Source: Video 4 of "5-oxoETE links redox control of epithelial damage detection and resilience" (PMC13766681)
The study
The authors cut the tail fin tip of living, anaesthetised zebrafish larvae (2.5 to 3 days old) and film white blood cells, comparing normal siblings with mutants in the pathway of 5-oxoETE, a lipid known to attract leukocytes. The mutants lack either dhrs7, a candidate enzyme gene, or hcar1-4, the fish counterpart of the human 5-oxoETE receptor OXER1.

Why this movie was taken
It belongs to the macrophage part of the wounding assay. Green is taken to be macrophages (mpeg1:eGFP), over a grey transmitted-light image. Two larvae are shown side by side, without labels; probably a wild-type sibling (left) and a mutant (right). From the file order the mutant is probably hcar1-4, but it could be dhrs7. Larvae are cut in isotonic medium; by the methods, about 5 min into imaging the bath is changed, here probably to hypotonic medium, which triggers the wound response. Spinning disc confocal, 10x; clock apparently in h:min, 00:00 to 01:05, about 1 min per frame. Scale bar length not stated.

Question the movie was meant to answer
How do macrophages behave after tail fin wounding, and does this differ between the two larvae?

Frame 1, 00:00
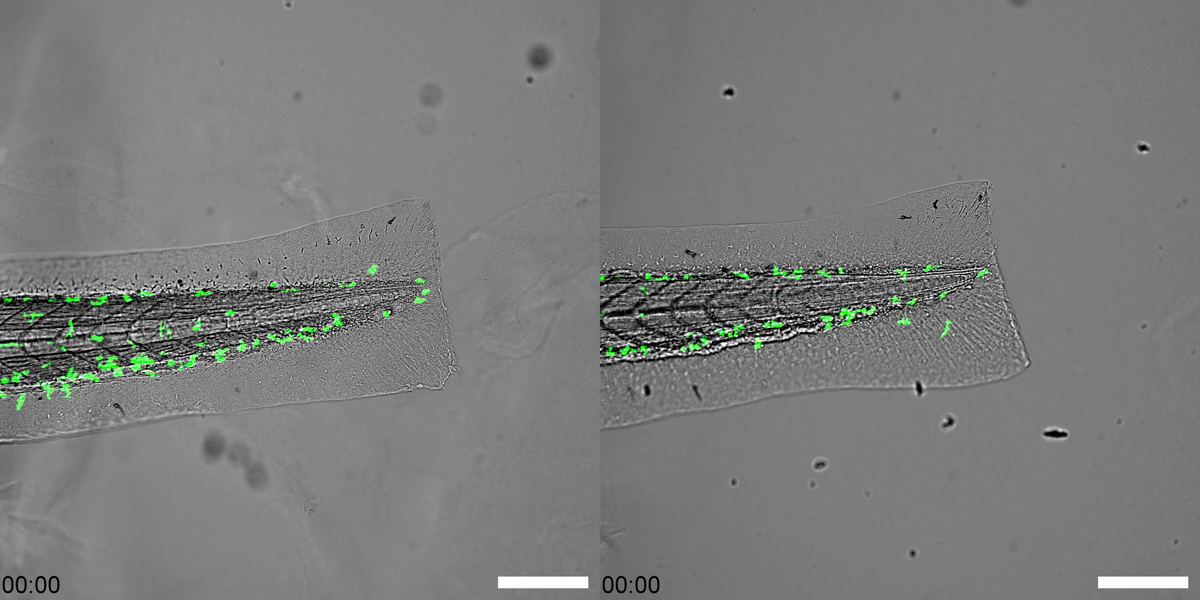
Macrophages in both freshly cut tail fins are still almost entirely in their resting territories, as expected if isotonic medium is holding back the wound signal. Most mpeg1:eGFP cells line the ventral tail, where the caudal haematopoietic tissue and vein lie, with fewer along the dorsal edge of the muscle and between the segments. The fin fold, two epidermal sheets around a thin matrix stiffened by radiating actinotrichia, is nearly empty of them. It ends in a clean, straight cut close to the notochord tip, with no cluster along the margin.

In other work, fresh water entering through a breached epidermis swells cells and their nuclei, activating cPLA2, and isotonic saline prevents rapid leukocyte recruitment until the bath is switched [PMC11661168]. The arachidonic acid released can be oxidised to leukocyte attractants such as 5-oxoETE. The test is whether macrophages, usually slower responders than neutrophils, need 5-oxoETE production or sensing to leave these niches.

The starting points are unequal. Three macrophages already sit close to the cut around the notochord tip in the probable wild type, but only one in the probable mutant, which also has two in its distal ventral fin fold, one of them elongated. The probable wild type also shows nearly twice as many macrophages overall, so later arrivals must be judged against each starting pool.

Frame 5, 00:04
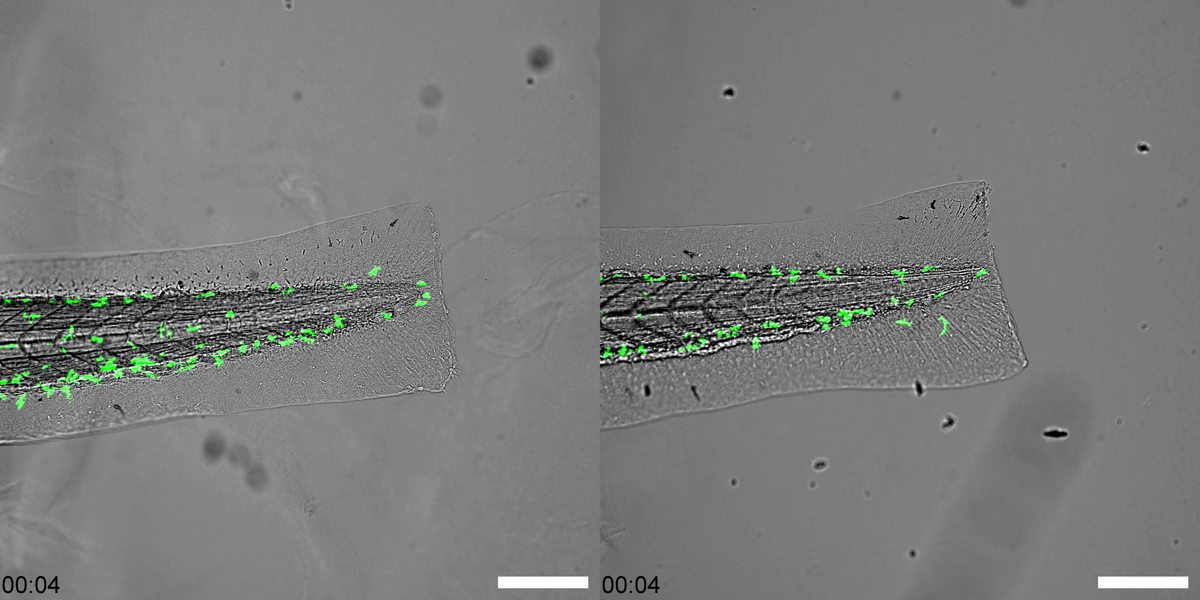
Macrophages in both larvae stay in their starting territories through these first four minutes, consistent with isotonic medium still withholding the osmotic wound cue. The ventral and dorsal populations keep their spacing, and none has newly reached the cut margin. The cells near the notochord tip remain there with only small changes in shape, so they are better read as a starting population than as early recruits.

The macrophages are not inert, though. In the probable mutant, the elongated cell in the ventral fin fold bends into an arc while barely moving, and its neighbour thins into a more pointed shape. This is probably actin-driven probing of the matrix between the epidermal sheets, without sustained directional migration. Such basal motility suggests that any later failure to recruit would not simply mean that the cells cannot move.

A blurred object enters the bath beside this larva from 00:02, possibly a pipette for the medium change, but the frames cannot show whether hypotonic medium has arrived.

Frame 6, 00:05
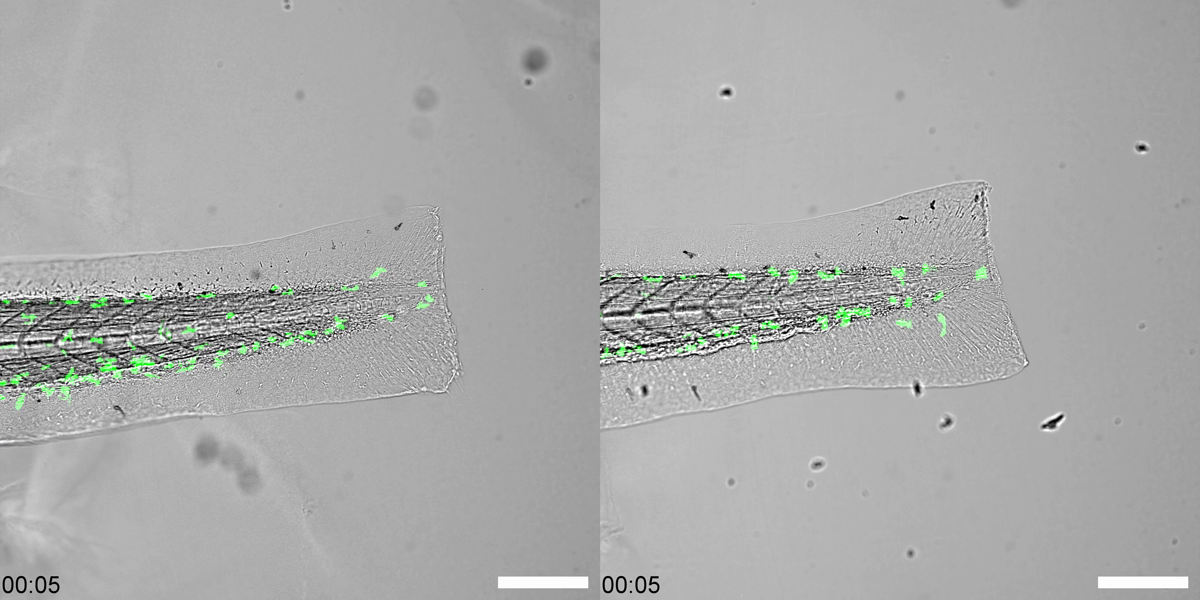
The bath around both larvae has probably just been exchanged, so this is the likely start of the osmotic wound signal. The transmitted light brightens in both larvae at once, the filmy material beyond the probable wild type's cut is swept away, and the blurred object beside the probable mutant is gone. This fits the planned switch at about 5 min, though the frames cannot show the medium's tonicity.

The macrophages have not yet answered. The ventral and dorsal populations hold their places in both larvae, and none has newly reached the margin. In the probable mutant, the arc-shaped fin-fold cell becomes shorter and thicker, and the cell at the notochord tip broadens, both almost in place. That could be continued probing; osmotic swelling is possible but not shown, and a slight focus change would also broaden cells.

A lag is expected if water entry, lipid release and oxidation must precede guidance. Recruitment is best timed from here.

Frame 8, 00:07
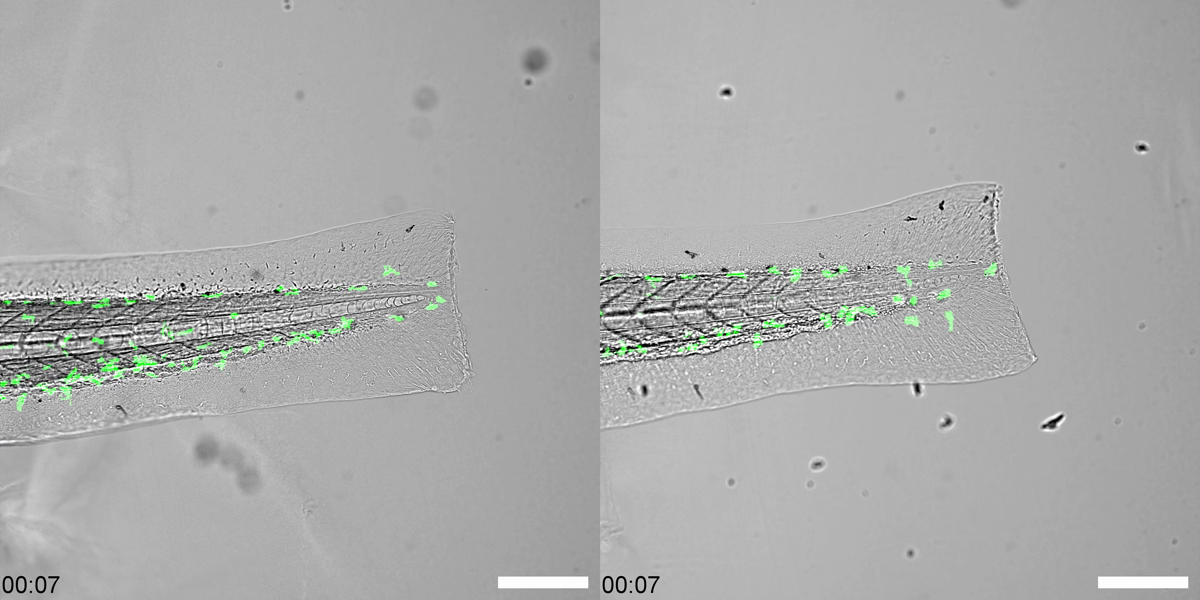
The tail tips are being carried outward in both larvae, most likely because the tissue is taking up water after the probable switch to hypotonic medium. Over these two minutes each cut margin advances steadily. Displacement is greatest near the tip and small in the proximal trunk, while settled debris stays put, so the tail is lengthening or straightening, not drifting. The notochord, a turgid rod of vacuolated cells, would convert swelling into axial extension. Its vacuolated cells become clearer in the probable wild type, though refocusing or relaxation of the tail could contribute.

The macrophages near the notochord tip ride outward with this tissue and keep roughly their distance from the wound, so this is not chemotaxis. In the probable mutant, the arc-shaped fin-fold cell straightens and its neighbour becomes more compact, but neither closes on the cut.

Because both larvae deform similarly, the osmotic stimulus probably reached both. Any later divergence would then lie downstream, in lipid production or sensing.

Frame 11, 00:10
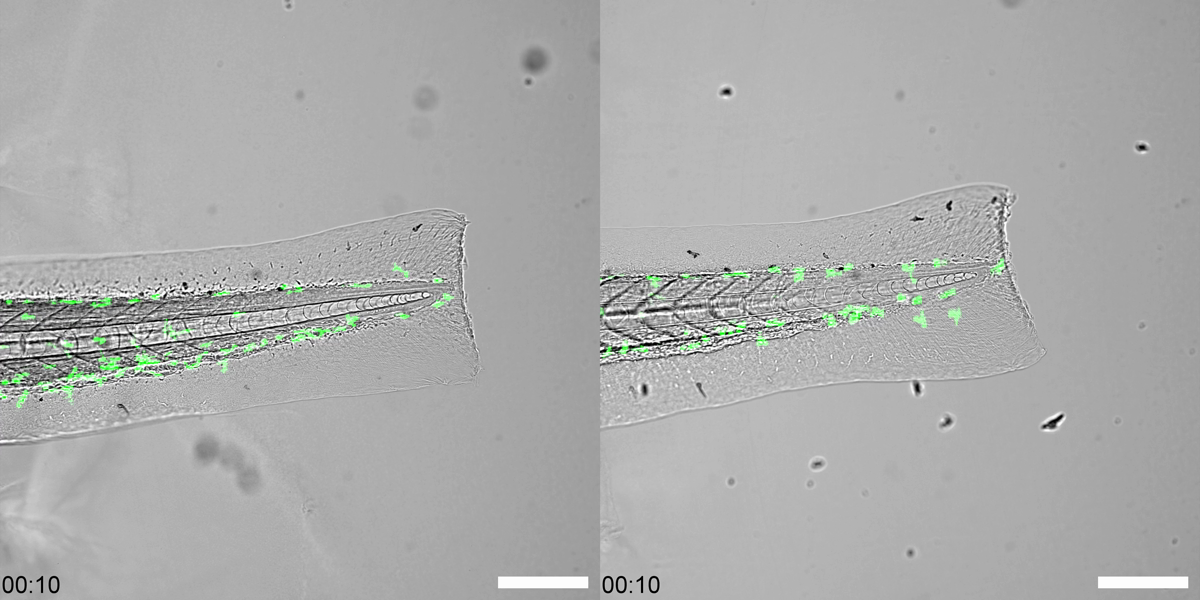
The wound epidermis is probably starting to close, while macrophages have still not been recruited to it. In both larvae the tail keeps extending, but the cut margin also becomes a darker, thicker line. In the probable mutant it bows slightly inward, and the upper corner begins to fold. In other work on larval fins, basal epidermal cells migrate and the superficial layer contracts like a purse string within seconds of injury, and isotonic sodium chloride largely suppresses the basal cell migration [PMC7721437]. The same response here would gather tissue this way. Refocusing could account for some of the darkening, since the mutant's distal notochord cells also become clearer.

The macrophages near the notochord tip mostly move outward with the tissue. The mutant's formerly elongated fin-fold cell rounds up into a lobed shape without approaching the cut. The ventral and dorsal populations largely stay put, but one macrophage at the lower edge of the wild type's caudal haematopoietic tissue has begun to push a process straight out into the ventral fin fold. This is the first sign of a niche cell becoming active, and it is not directed at the wound.

About five minutes after the probable switch, the tissue responds before macrophage recruitment begins, and the two larvae do not yet differ clearly.

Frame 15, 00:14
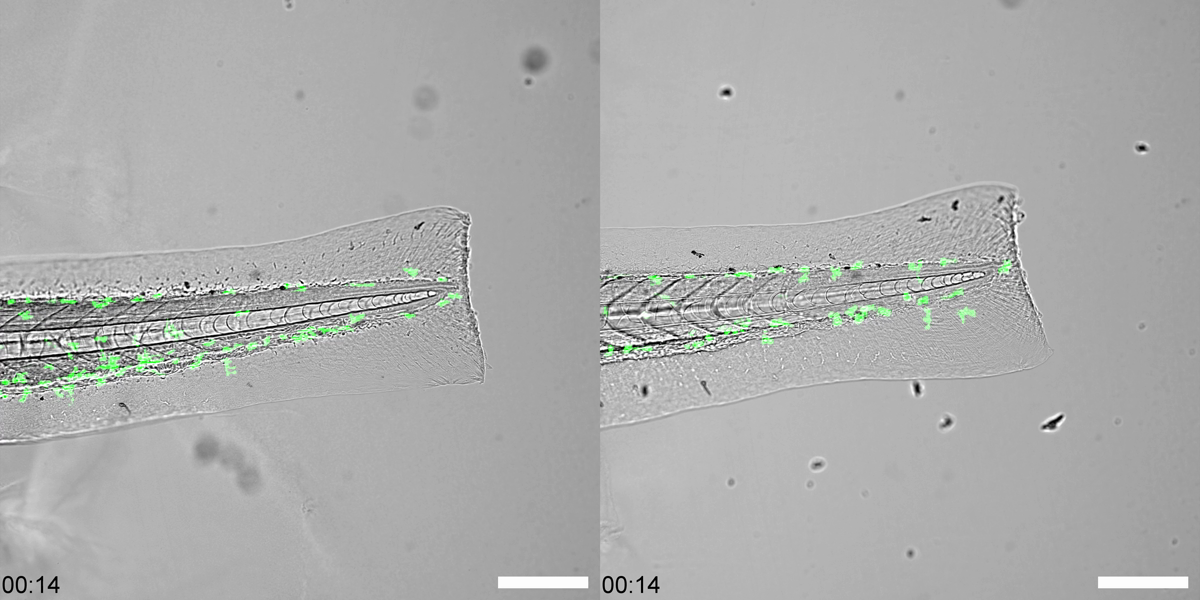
Macrophages are becoming active nine minutes after the probable switch, and the first slight approach to the wound comes from a cell that was already beside it. In the probable wild type, the foremost macrophage at the notochord tip stretches toward the cut and narrows its gap by about a third, moving further than the tissue around it. A cell in the dorsal fin fold also shifts tailward slightly more than its surroundings, a weak hint of active approach. The niche cell's process into the ventral fold lengthens and branches while its body stays anchored. It points outward rather than toward the cut, so it is probably exploring.

In the probable mutant, the more proximal of the two ventral fin-fold cells stretches out across the tail axis. The distal one stays lobed and moves tailward, mostly carried by the tissue as the tail still lengthens. These cells can evidently still remodel their shape.

In both larvae, fine lines converging on the cut become clearer, probably actinotrichia or epidermal folds drawn together by contraction. Rounded bodies collect outside the mutant's dorsal wound corner, possibly shed or swollen damaged cells. No macrophage has yet reached either cut, so recruitment still does not separate the larvae.

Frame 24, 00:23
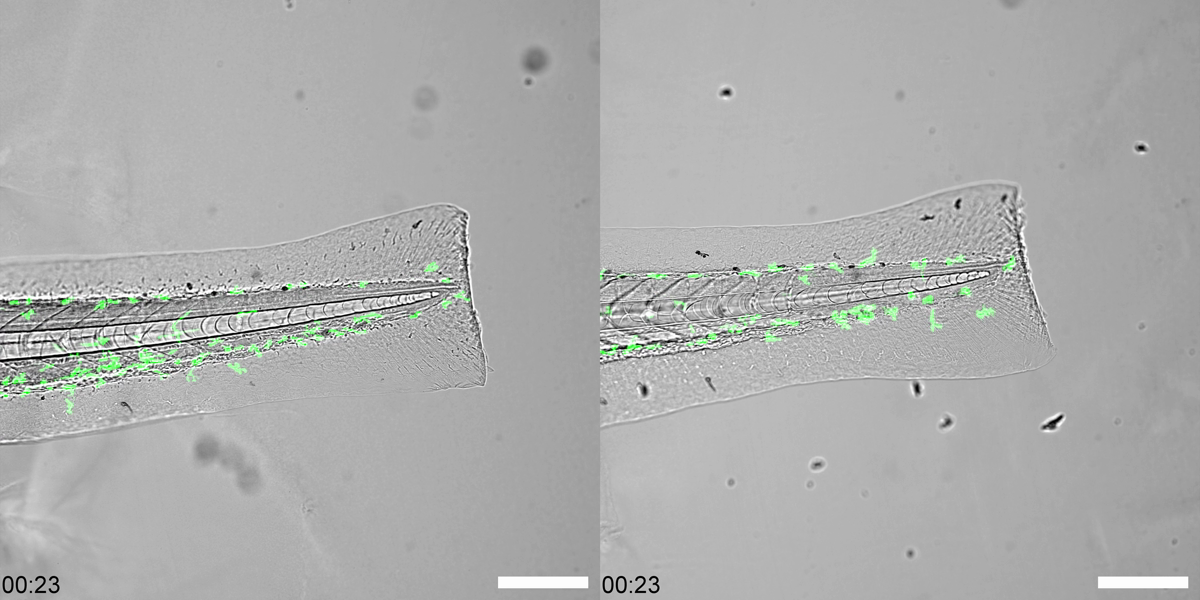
The first macrophage reaches a wound in this interval, while others begin to move actively toward it. In the probable wild type, the foremost cell at the notochord tip stretches out and plants its leading end against the cut by about 00:18 to 00:20, some 14 min after the probable medium switch. The dorsal fin-fold cell advances steadily and closes roughly two-fifths of its gap, confirming the earlier weak hint. In the probable mutant, the distal ventral fin-fold cell moves a similar distance tailward, while its single notochord-tip cell holds back from the margin. Tail lengthening ends at about 00:19, and local tissue moves too little to explain these advances.

Most macrophages stay in their niches. Some push outward far from the cut: the branched wild-type cell has left its niche for the ventral fold, a more proximal one stretches out behind it, and one mutant cell extends into the dorsal fold. These look like wider mobilisation or exploration, not guidance.

The earliest movers were all close to the wound, so they may be following another cue, such as hydrogen peroxide or damage-released molecules, or moving partly by chance. Dependence on 5-oxoETE may only show in recruitment from the distant pools.

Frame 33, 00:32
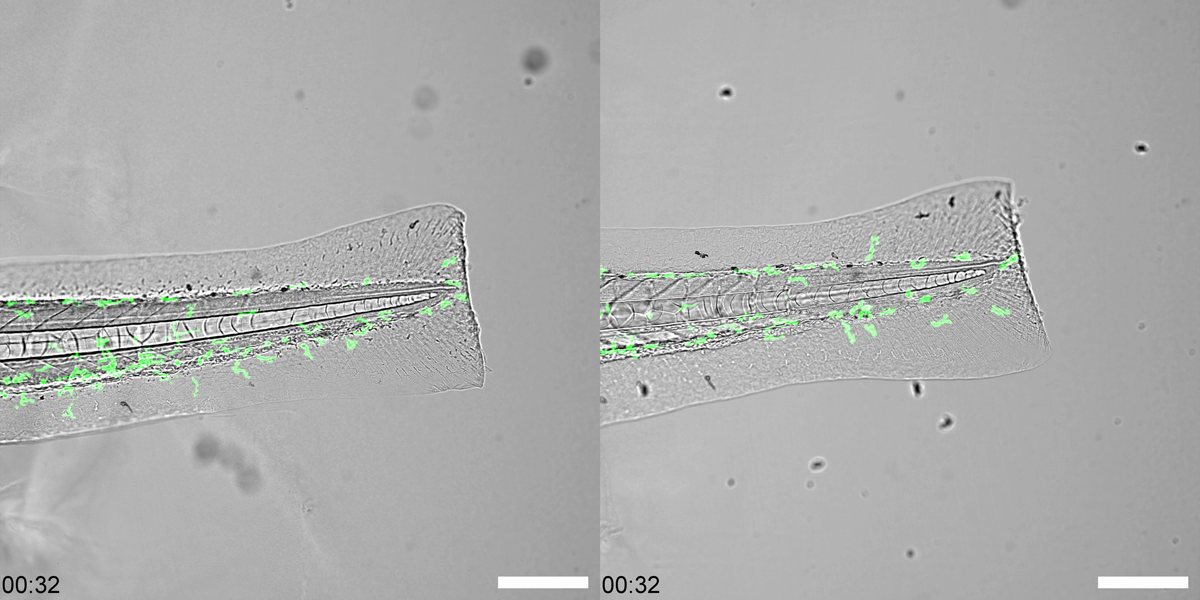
Macrophages nearest the cut keep moving in, while those in the ventral niche mostly spread sideways. In the probable wild type, the cell that first touched the cut pulls its body up and settles there, and the dorsal fin-fold macrophage closes more than half of its remaining gap. In the probable mutant, the notochord-tip cell stretches out and touches its cut from about 00:30, some ten minutes later than its wild-type counterpart, although both began at a similar distance. The distal ventral fin-fold cell also advances, and its neighbour turns from lying across the tail to lying along it and shifts tailward. The margins draw back slightly, so cells that gain ground are crawling through the tissue, though for the mutant's tip cell this retreat of the margin also narrows the gap.

The ventral pools are loosening in both larvae. Several wild-type macrophages bulge or step into the ventral fold, and two mutant cells push out of their cluster, while a dorsal cell stretches further outward. This is probably a general rise in motility with weak directional guidance.

The mutant can thus still polarise and move toward the wound over short distances, so 5-oxoETE is probably not essential for that. One cell touches each cut and neither has a cluster, and long-range recruitment remains untested.

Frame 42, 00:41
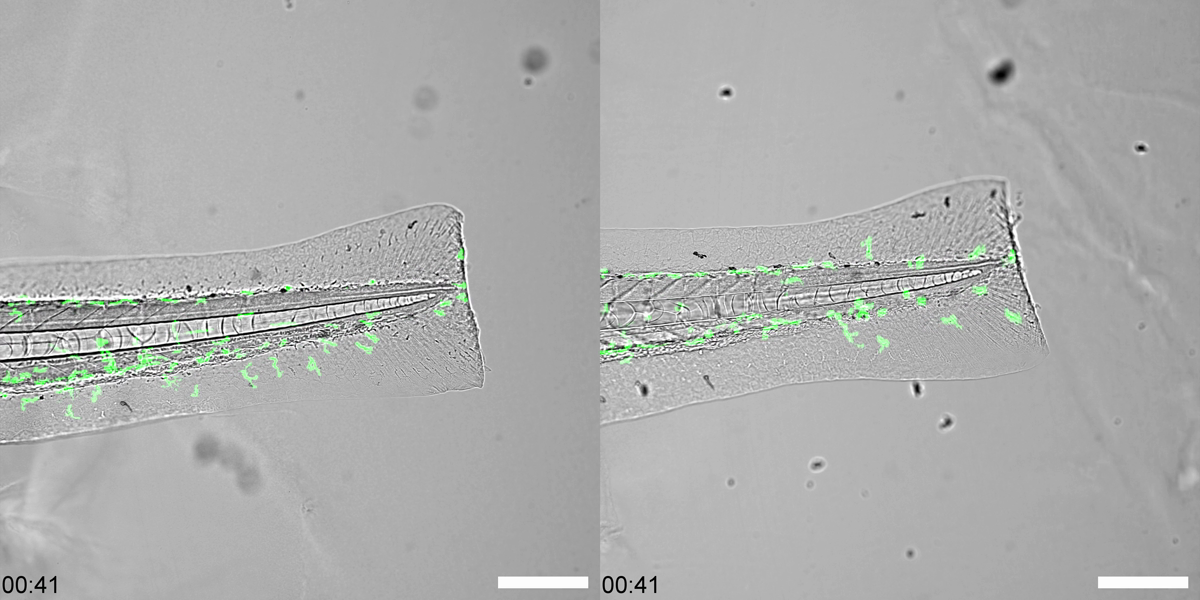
Macrophage recruitment is broadening in both larvae about 36 min after the probable switch, but it is still sparse. In the probable wild type, two more cells reach the cut at about 00:36, the dorsal fin-fold macrophage, which becomes compact against it, and the cell above the notochord tip, which stretches out to it. Three cells now touch the margin. More cells from its ventral niche stand in the fin fold along the distal tail. Several have shifted tailward as well as outward, which suggests that weak wound guidance is being added to general mobilisation.

In the probable mutant, the elongated cell at the notochord tip draws up its rear and becomes compact against the margin, still the only one touching it. The distal ventral cell and its neighbour keep advancing. A dorsal macrophage leaves the muscle edge and heads obliquely toward the wound, and a cell from the ventral cluster also moves outward and tailward. The tissue hardly moves, so this is active migration.

Mutant macrophages can therefore leave resting positions too, which weakens a strict 5-oxoETE requirement for exit. The difference of three contacts to one mostly reflects how many cells started beside each cut. Most proximal cells remain in place in both larvae.

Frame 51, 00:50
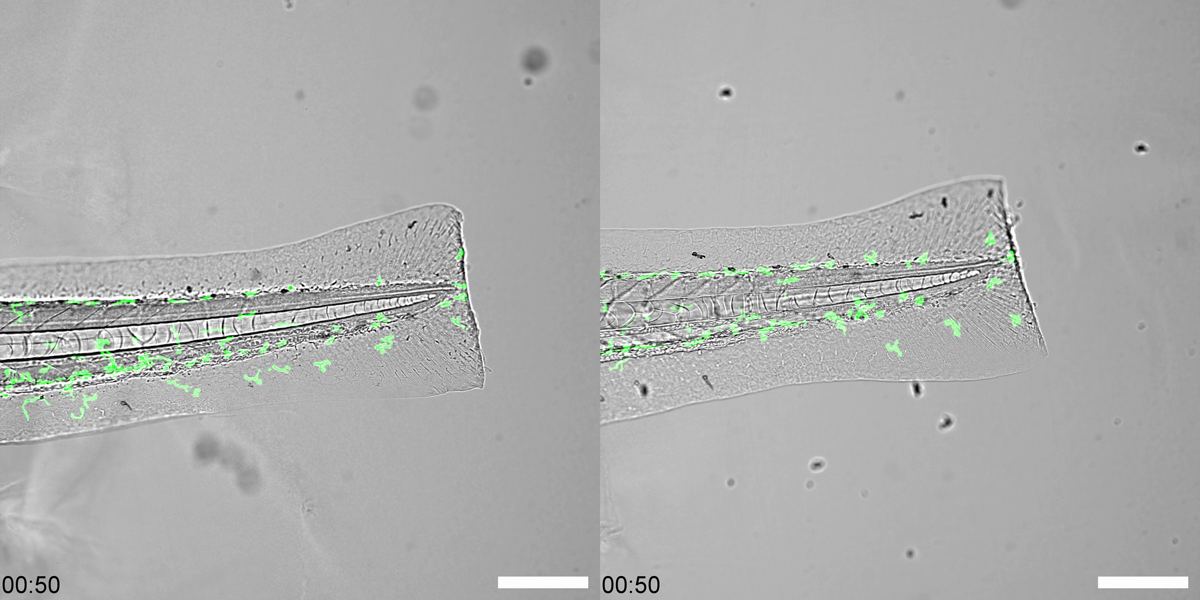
Macrophages closest to the wound are settled at the cut while more distant cells advance unevenly, so recruitment remains a trickle in both larvae about 45 min after the probable switch. In the probable wild type, the three cells at the margin stay there, and a fourth, from the ventral edge of the tail, has crawled to just inside the cut. Several ventral fin-fold cells move modestly tailward.

In the probable mutant, one cell stays at the margin while macrophages flanking the notochord tip close in from above and below. The distal ventral cell nearly stops just short of the margin and becomes more branched; perhaps it has reached a region where the cue no longer gives it a clear direction. Its neighbour stretches outward and makes little headway, while a more proximal cell continues tailward and outward.

Two mutant excursions collapse: a dorsal cell draws back toward the muscle edge and an elongated ventral cell shortens toward its cluster. Leaving the niche is therefore partly reversible exploration, so some earlier exits were weaker evidence of recruitment than they seemed. Three wild-type cells touch the cut against one in the mutant, but each number could be built almost entirely from cells that began nearby, so it is not yet evidence for a guidance defect.

